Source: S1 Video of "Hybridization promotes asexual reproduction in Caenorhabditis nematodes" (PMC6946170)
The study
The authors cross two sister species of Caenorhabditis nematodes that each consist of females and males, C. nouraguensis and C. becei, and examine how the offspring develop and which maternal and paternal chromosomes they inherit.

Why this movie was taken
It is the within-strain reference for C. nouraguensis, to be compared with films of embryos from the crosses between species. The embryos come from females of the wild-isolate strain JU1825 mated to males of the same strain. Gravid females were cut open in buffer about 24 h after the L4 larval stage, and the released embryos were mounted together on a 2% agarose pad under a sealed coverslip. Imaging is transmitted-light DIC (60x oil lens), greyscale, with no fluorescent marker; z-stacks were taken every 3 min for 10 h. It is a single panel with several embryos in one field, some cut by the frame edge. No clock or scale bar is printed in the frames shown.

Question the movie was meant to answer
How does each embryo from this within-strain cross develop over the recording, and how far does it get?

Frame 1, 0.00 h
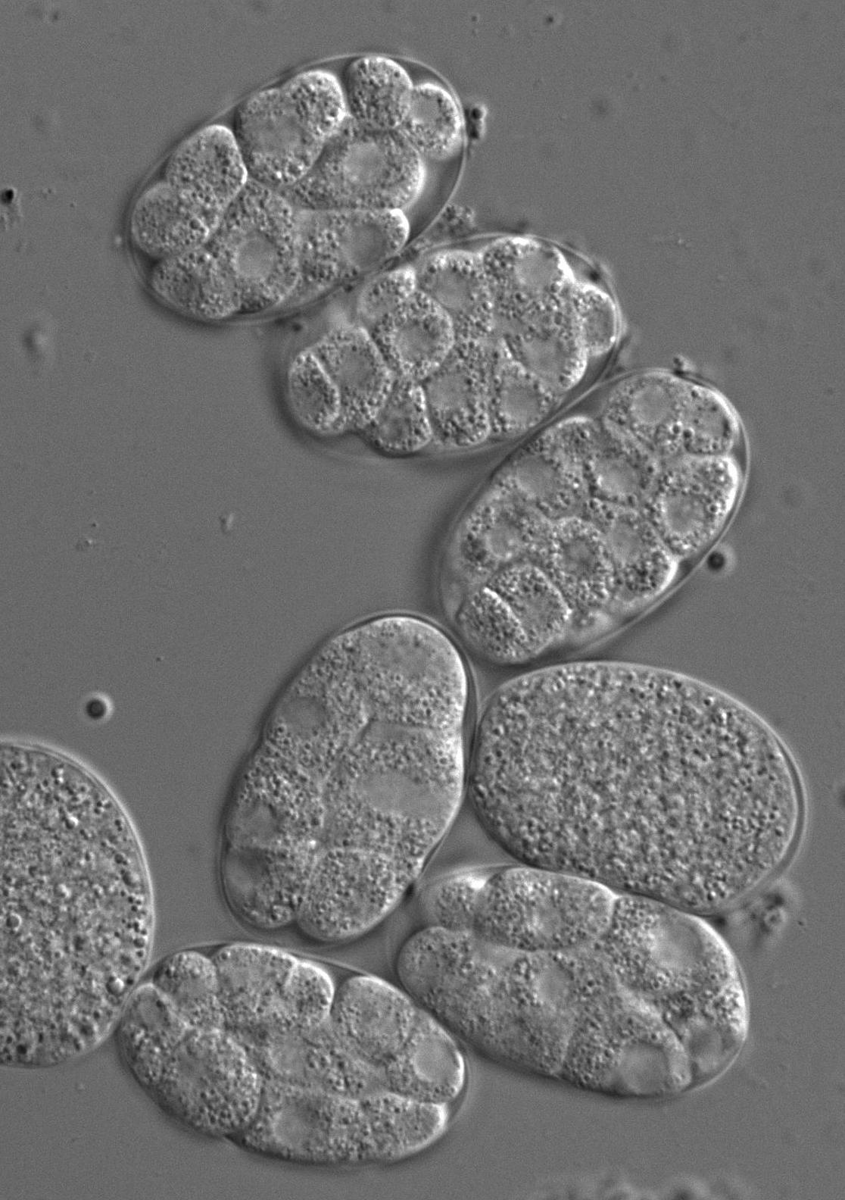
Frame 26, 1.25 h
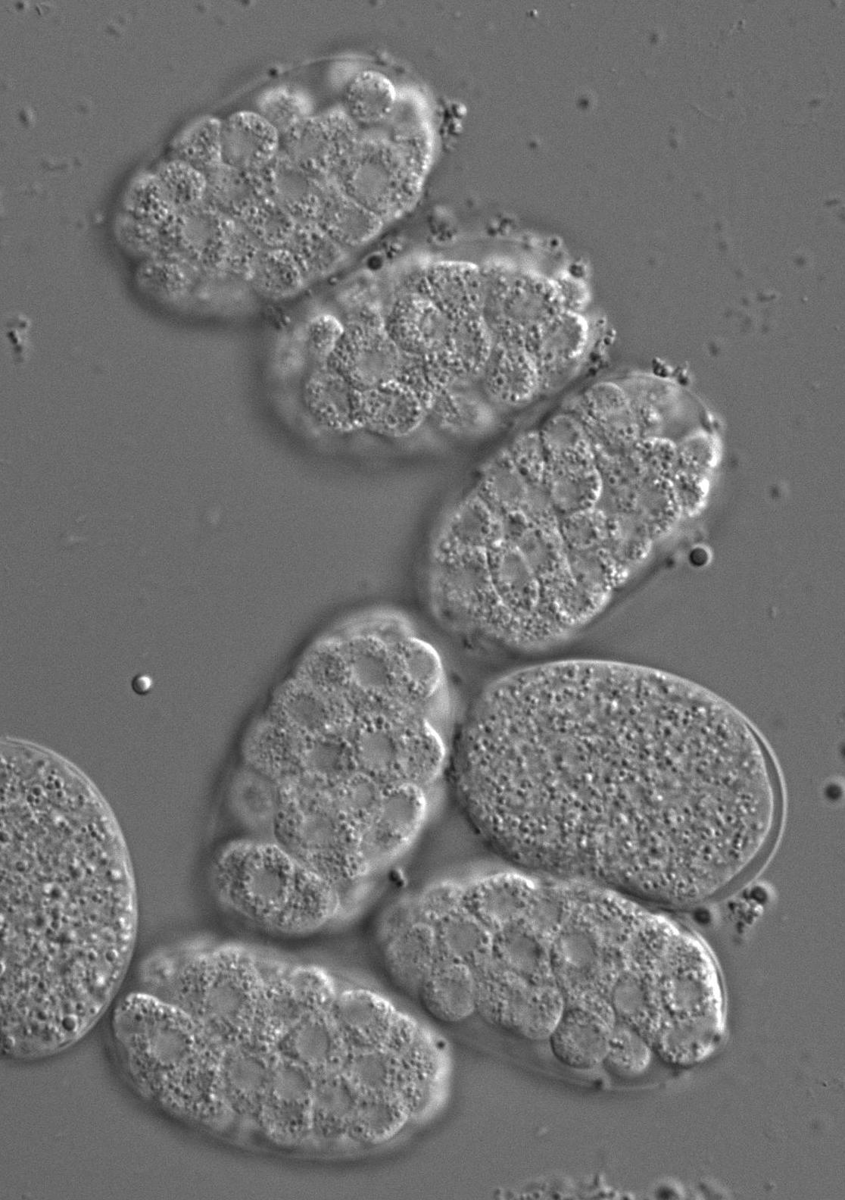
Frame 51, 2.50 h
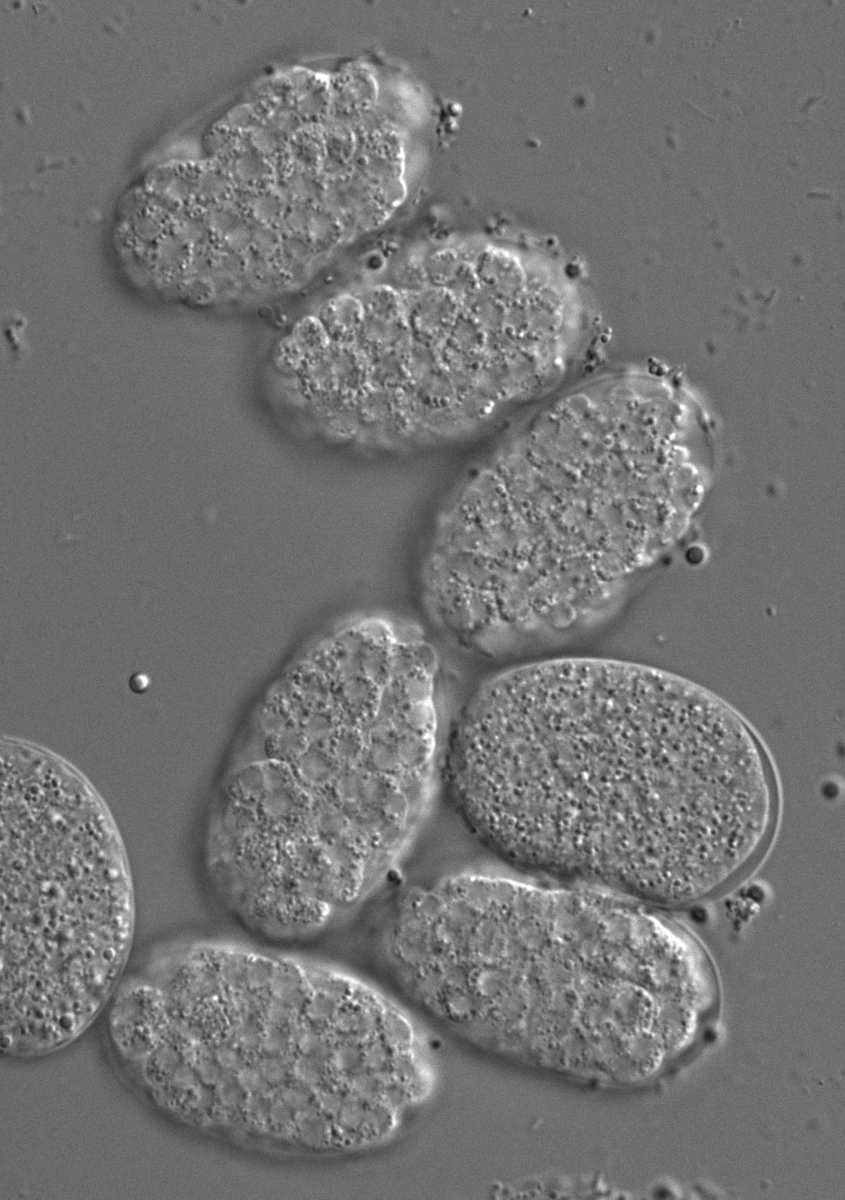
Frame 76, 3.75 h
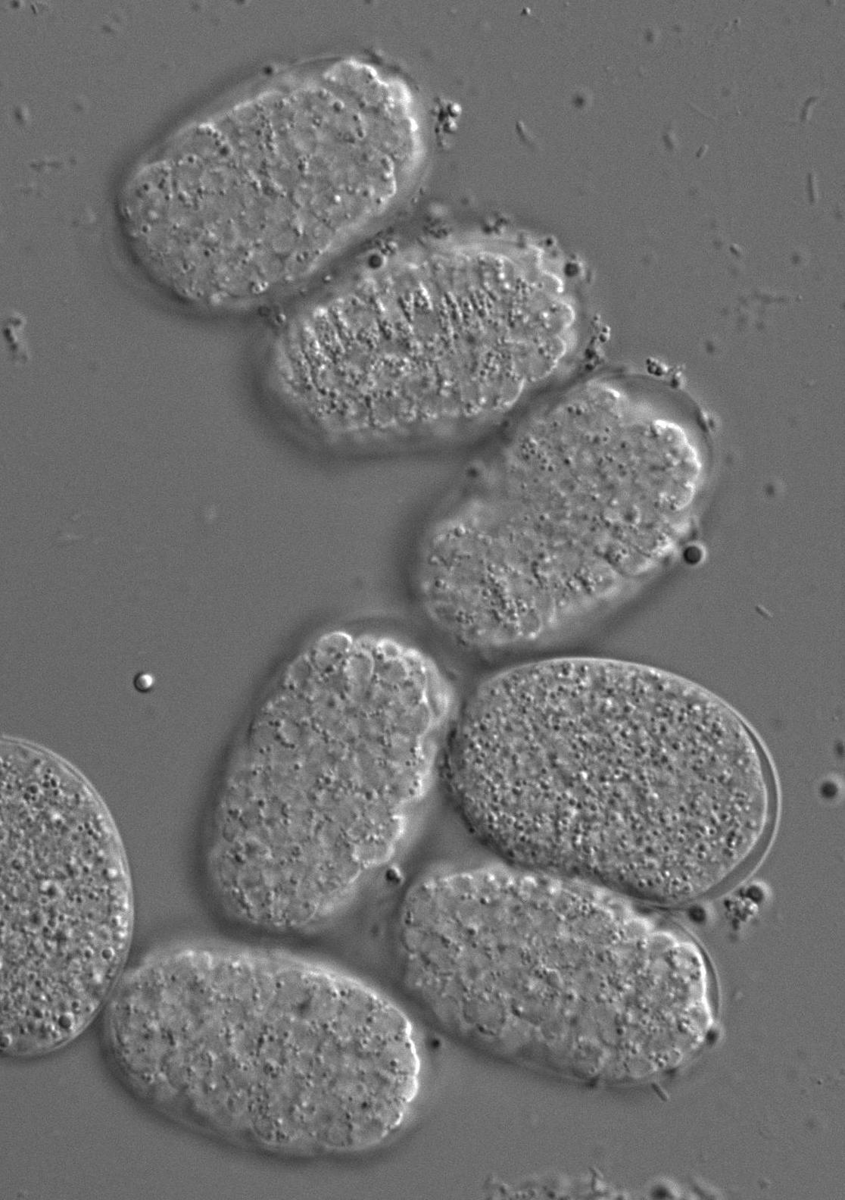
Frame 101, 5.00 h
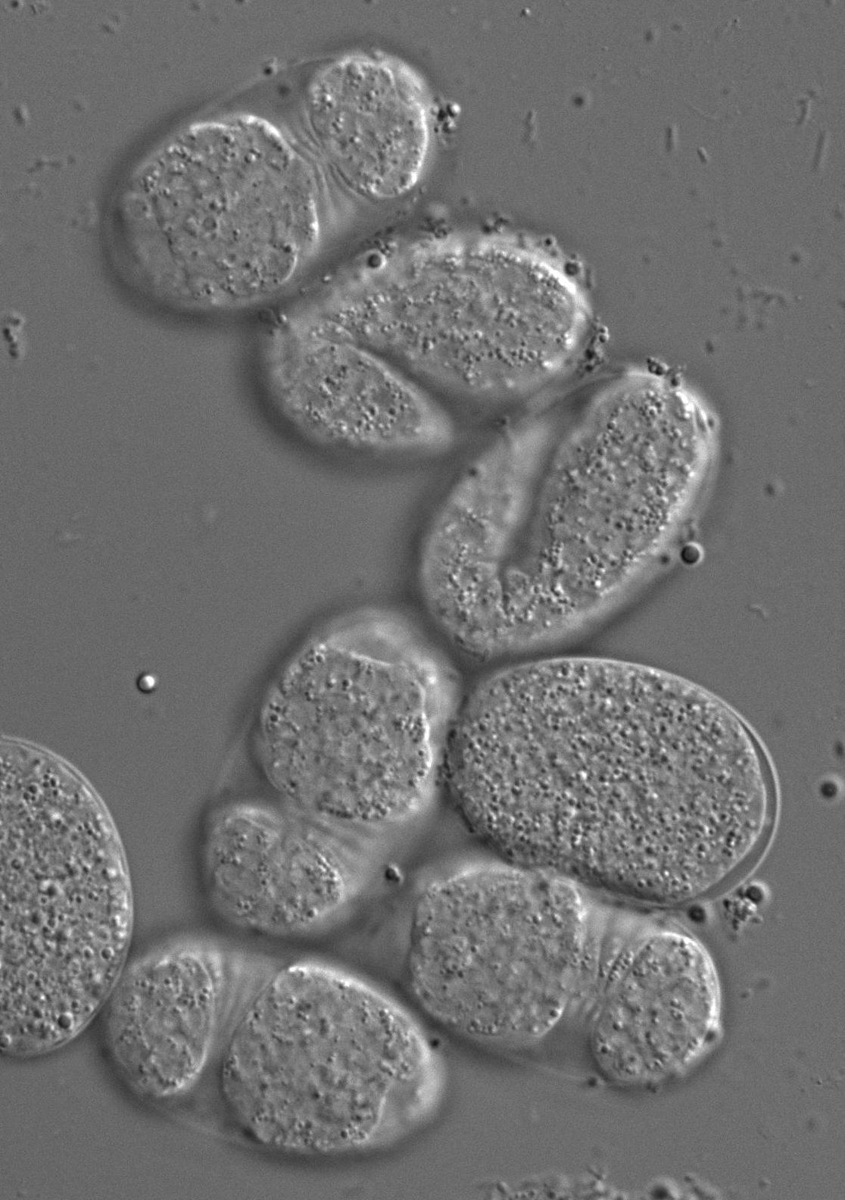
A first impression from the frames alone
The embryo with fewest visible cells at the start overtakes the topmost embryo by morphogenesis. At 0.00 h the middle embryo shows the fewest and largest blastomeres, while the topmost shows more and smaller ones. By 4.55 h the order is reversed: the middle embryo has pinched into head and tail lobes and the topmost has not. At 5.40 h the middle is folded in side view while the topmost is still two lobes, and by 5.70 h the middle is clearly longer. Siblings under the same coverslip may therefore run at different rates, or the number of early cells may be a poor stage marker. This matters for a reference film, because hybrid delay would be judged against this spread. The initial gap could be overstated, since one focal plane misses cells and the middle embryo may have been in mitosis without clear nuclei.

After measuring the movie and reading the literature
One embryo folds later than its siblings
In one film of normal worm embryos, one of four comparable siblings was among the first in early cell divisions but last to fold its body, by about 12 to 18 minutes against a neighbour that had started about 10 minutes behind it; whether this is a slower pace or the viewing angle is untested.

What could not be tested comes first. Only one focal plane is published, so nuclei cannot be counted through the embryo and cells cannot be followed by lineage. That the division rounds compared here are the same round is an inference from similar cell size.

Six embryos develop in this film. The claim concerns one pair: the topmost, and the middle one beside the arrested egg. Four, including this pair, lie in comparable view.

At frame 1 the middle embryo does show fewer, larger cells, about six or seven against about ten. It is caught in mitosis, and by frames 13-16 the two look alike in visible cell number and size. Central cells divide at about frames 4-5 and 18-19 in the topmost and 7-8 and 21-22 in the middle. If these rounds match, the middle embryo was about 9 min behind, which largely meets the first reader's refuting condition for the big initial gap.

Later the order is reversed by eye. The middle pinches at frame 86-87 and the topmost at about 92; side view comes at 107-108 against 111-112, and a similar hairpin five or six frames apart. The lead is 12-18 min.

Which embryo is unusual? From the second round to the side turn, three of four siblings take 4.30-4.35 h and the topmost 4.65 h. So one of four is slow; the middle one is not clearly fast. The pinch marker spreads more widely, 3.25-3.68 h, with the middle shortest.

Some measurements go against this. The weak motion threshold reverses the pair and an intermediate one ties, though the strong one agrees. The automatic waist measure agrees for the pair but ranks the lower right embryo later than the topmost, unlike my eye. Roll and focus therefore remain a real rival. The 97% figure in a check covers reading error only.

Repeats: none of three other movies tests the reversal. C. becei siblings start folding at different times, but their early rounds were not scored; the hybrids viewed had not reached the lobed stage.

The passages and figures read in the source paper do not treat sibling timing. Variable pace between C. elegans embryos is already treated as something to correct for, and individual variability around enclosure is reported with the same orientation caveat. What remains is one small example in another species, cause untested, of little weight for hybrids that arrest earlier.

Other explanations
(a) Roll or focus makes the topmost's pinch and turn look late, with no true rate difference: about 0.25. For: one plane only; weak motion threshold gives the opposite order and 3x ties; the automatic waist disagrees with the eye on lower right. Against: pinch, turn, hairpin and strong motion give the same sign for the pair. (b) The middle was a whole round behind and overtook by much more: about 0.1. Against: visible cell numbers match by frames 13-16 and both have 42 min intervals; not excluded without lineage. (c) Mounting damage or contact versus intrinsic variation as the reason for the slow topmost embryo: not separable here. (d) Different temperature: unlikely across one field, not tested. (e) Sex or different mothers (20-40 females pooled): not testable. (f) Splice or timing fault: cannot reorder two embryos in the same frames.

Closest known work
Nearest: PMC5874040 (opened by passages): C. elegans 4D alignment; says variability in developmental rates and imaging start times must be addressed, and uses nuclear number for staging. Same: embryos differ in pace. Differs: C. elegans, fluorescent markers, no order reversal in the passages read. PMC12608371 (opened by passages): dorsal intercalation and ventral enclosure durations vary more between individuals than later stages, possibly because of embryo orientation. Same: the view caveat that applies here. PMC8433184 (opened by passages): bean-to-twitching and twitching-to-hatching intervals as mean and SEM, no cleavage staging seen. PMC10070942 (abstract only): morphodynamics and variability in 52 C. elegans embryos. Left as new: only one pair's order change in C. nouraguensis.

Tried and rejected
Automated nucleus counting: too many misses and halo false positives to give a lag. Waist segmentation: noisy, early dips trip the 0.9 and 0.85 thresholds, and it disagrees with the eye on lower right. Motion onset: order depends on threshold. First motion run: misplaced mask on the second embryo, redone. Hatching cannot rank the pair: both are still in their shells at 10 h. The second and third embryos were left out because they lie in a different orientation. My earlier wording, that the middle is fast and that intervals vary independently among siblings, was dropped: the turn marker shows three siblings alike and one slow.

